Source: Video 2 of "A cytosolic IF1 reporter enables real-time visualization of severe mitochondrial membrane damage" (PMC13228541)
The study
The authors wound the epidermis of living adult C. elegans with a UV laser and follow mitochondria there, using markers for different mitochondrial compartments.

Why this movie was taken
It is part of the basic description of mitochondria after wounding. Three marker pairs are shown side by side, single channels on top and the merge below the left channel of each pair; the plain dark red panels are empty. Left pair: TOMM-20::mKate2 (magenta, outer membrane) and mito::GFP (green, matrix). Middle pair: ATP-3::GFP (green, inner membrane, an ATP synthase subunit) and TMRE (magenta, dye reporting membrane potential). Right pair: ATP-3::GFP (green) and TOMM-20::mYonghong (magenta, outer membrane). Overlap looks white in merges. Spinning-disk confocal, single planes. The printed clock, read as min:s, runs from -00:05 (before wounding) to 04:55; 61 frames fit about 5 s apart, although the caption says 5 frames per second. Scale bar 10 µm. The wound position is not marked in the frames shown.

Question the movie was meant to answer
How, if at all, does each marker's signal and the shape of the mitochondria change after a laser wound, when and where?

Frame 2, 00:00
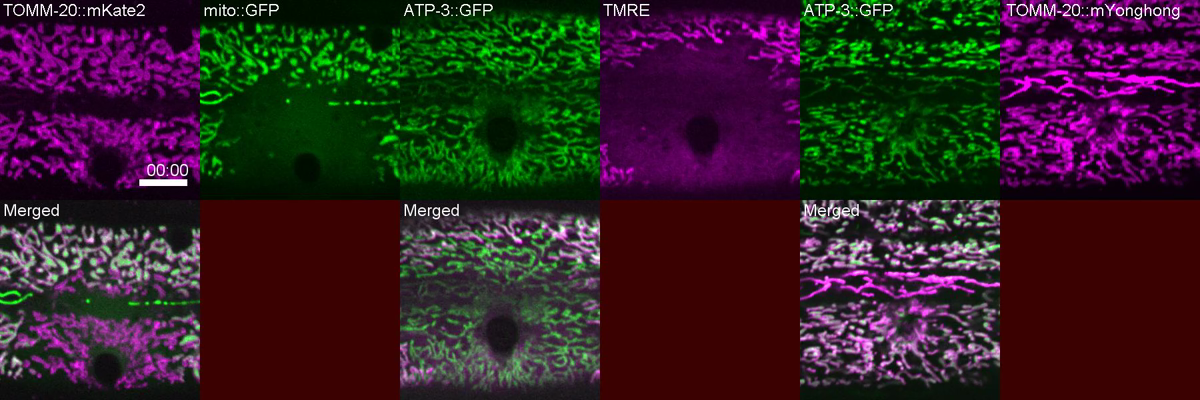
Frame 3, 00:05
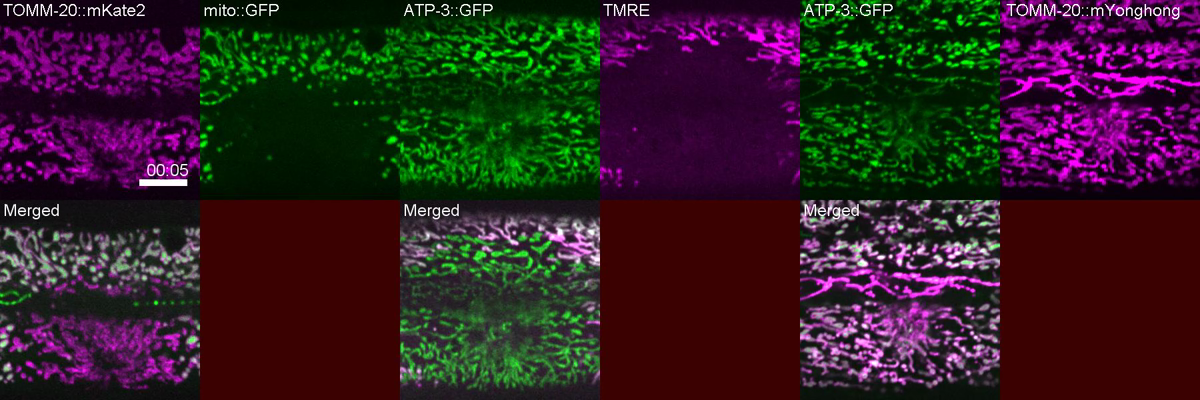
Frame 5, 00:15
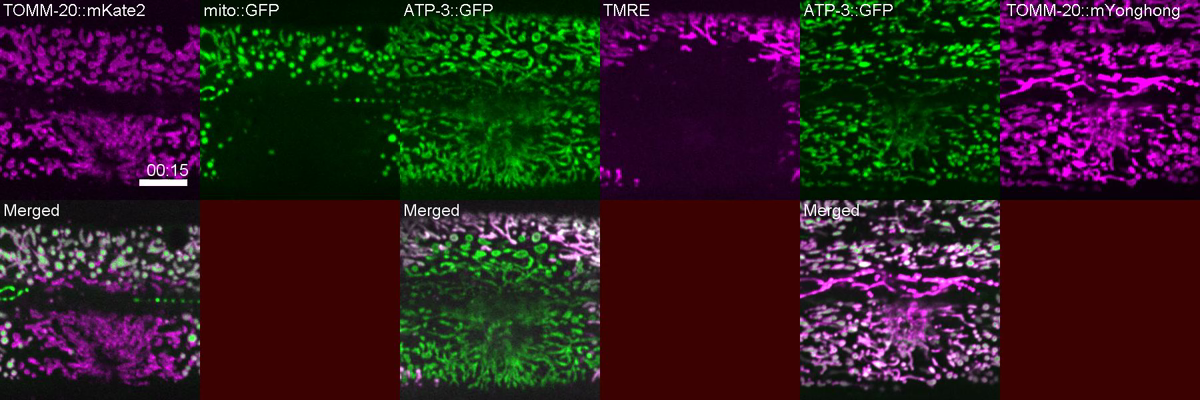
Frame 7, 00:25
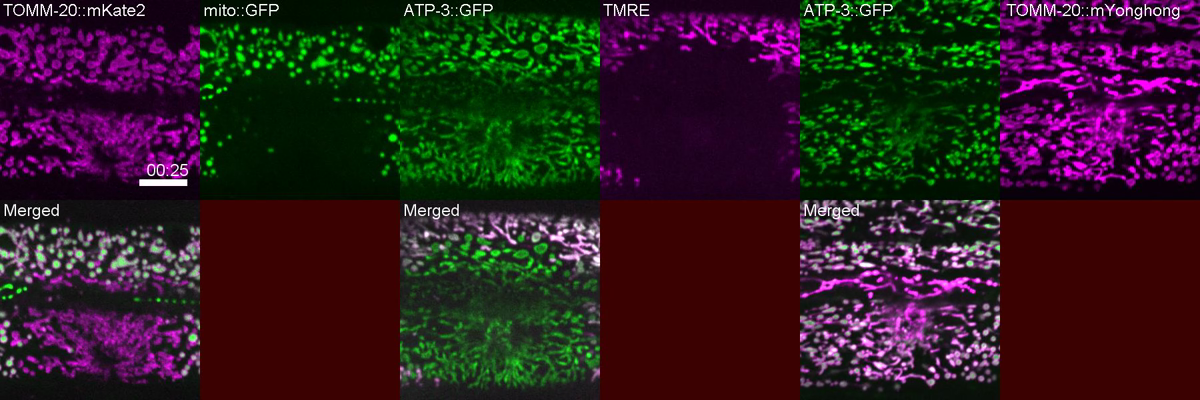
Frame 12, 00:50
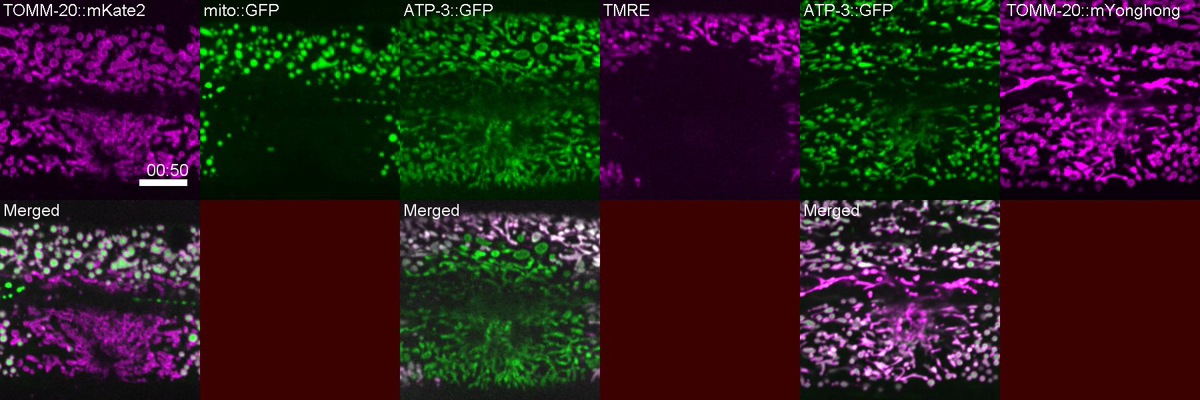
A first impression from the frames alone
Matrix loss crosses from hyp7 into what is probably the seam syncytium, and continues there late. Seen: by 00:00 mito::GFP disappears from the seam mitochondria nearest the wound as well as from hyp7, and a haze fills that strip. The seam mitochondria that remain to one side of the gap become an evenly spaced row of beads, which fades out by about 01:30, while nearby hyp7 spheres stay bright. At the other end of the same strip, rounded seam mitochondria keep their matrix marker. Established: adult seam cells form their own syncytium, separate from hyp7. Inference: either the trigger crosses a cell boundary (gap junctions, direct laser damage or pressure), or both tissues were hit. The late fading suggests a second, slower route to matrix loss that is separate from the first burst.

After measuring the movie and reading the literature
Neighbouring seam mitochondria lose their contents in two stages
When a laser wounds the worm's main skin cell, mitochondria in the neighbouring seam strip also lose their matrix marker: most near the wound at once, and five of seven beads in one row at the edge over the next one and a half to two minutes, while 50 other spots at similar distances kept it.

What is missing comes first: no membrane, calcium or outer-membrane marker for the seam accompanies this wound, and there is no z-stack. How the loss crosses, and why it continues, is untested.

The adult lateral epidermis has two syncytia side by side: hyp7, wounded here, and the narrow seam. The strip is very probably seam: Pcol-19 mito::GFP marks its mitochondria while hyp7-driven TOMM-20 leaves it dark.

The observation holds. The wound lies about 14 µm away, yet in the first frame after it the nearest seam mitochondria have lost matrix marker, and haze crosses the border without a step. To the right a continuous tubule has become seven beads about 2 µm apart. Five of seven fade to near background by about 01:50, a sixth falls to a quarter and the outermost stays. None of 50 other spots within 115 px falls below 0.3, so bleaching is excluded. Focus is less certain: three beads keep their width, but two widen as they vanish. All seven may be one tubule, so this is one event.

Is the crossing a message or a shared injury? A shared physical insult fits best. In 2 of 2 whole-field MAI-1 movies the seam's brighter cytosolic signal near the wound collapses by 5 s, as if the seam leaks. Against this, reporter binding and bleaching contribute, the seam beside another wound is still bright at 5 min, and in Video 1 seam matrix signal is intact in the first frame and falls over about 7 s. A relayed signal therefore remains possible.

Is there a second, slower phase? At matched distance, yes in this animal: hyp7 matrix area at 90-100 px settles by 00:05 to 00:20 and stays near half, while right-hand seam goes from 0.40 to zero by 01:45. Video 1 also shows late seam loss (1.13, 0.45, 0.11 at 85-100 px), slower and without the bead row, though its wound centre is uncertain. This argues against my first reading that distance alone explains it. It does not prove a separate route: a more fragile seam, or one beaded tubule draining, would look the same, and 5 of 172 spots outside the seam band also fade in Video 1. The five inner beads share a half-time, so a neat outward sequence is not supported.

The paper prints the same beads in Fig. 1B, but I found no comment on them. Fu 2020 reported seam fragmentation after wounding. Staged matrix loss in seam is what remains: a modest new case of a known response.

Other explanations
1. Relayed signal such as calcium through junctions, for the immediate loss (about 25%). For: seam lag of seconds in Video 1. Against: seam cytosolic collapse. Hyp7 rim there also falls gradually (98, 84, 69, 49, 37). Not tested.
2. Distance alone explains everything: my first reading, now disfavoured (about 10%). Both movies show more final seam loss than hyp7 at equal distance: Video 2 90-100 px 0.00 against 0.50; Video 1 65-75 px 0.00 against 0.47. Caveat: the Video 1 centre was set by eye at y=205; an automatic estimate gave y=173, nearer the seam, so that comparison is weak.
3. A distinct, slower seam-specific route (about 25%). For: the matched comparison. Against: 5 of 172 spots outside the seam band in Video 1 also end below 0.3, including rim spots and one that loses TMRE with it at about 210 s (some may be tracking errors). Greater seam vulnerability would look the same.
4. Seam beads leave focus (about 15%). For: two beads widen. Against: three do not, neighbours and bead 193 stay sharp.
5. Bleaching: excluded (0 of 50).
6. Strip is hyp7: very unlikely, no hyp7 TOMM-20.
Rivals 1 and the breach concern the immediate loss; the others the late loss.

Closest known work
Nearest: PMC7044169 (Fu 2020, passages read): needle wounding fragments mitochondria in hyp7 and adjacent seam cells. Same: seam involvement. Differs: fragmentation, not matrix loss. What is left as new: the staged matrix loss in seam.
PMC13228541 (source, opened): matrix release, same animal in Fig. 1B; seam and late kinetics not discussed in passages found.
PMC13655164 (passages read): outward mitochondrial calcium uptake after wounding, some seam differences; no matrix release in passages read.
PMC13627768 (pearling review, passages read): periodic beading; warns that matrix images alone prove neither pearling nor continuity.
PMC11853634: abstract only, phototoxic pearl-necklace mitochondria in fibroblasts.

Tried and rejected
Bleaching, saturation, lateral drift (see details). Row-finding in a check jumped to a hyp7 sphere from f16 and was discarded. One control apparently lost in a check returned at f41: tracking error. My earlier claims that beads fade in order of distance and that distance alone explains the seam lag were tested in a check: the first holds only for the outer two of seven, the second is disfavoured. Left-hand seam area in a check discarded because of movement.

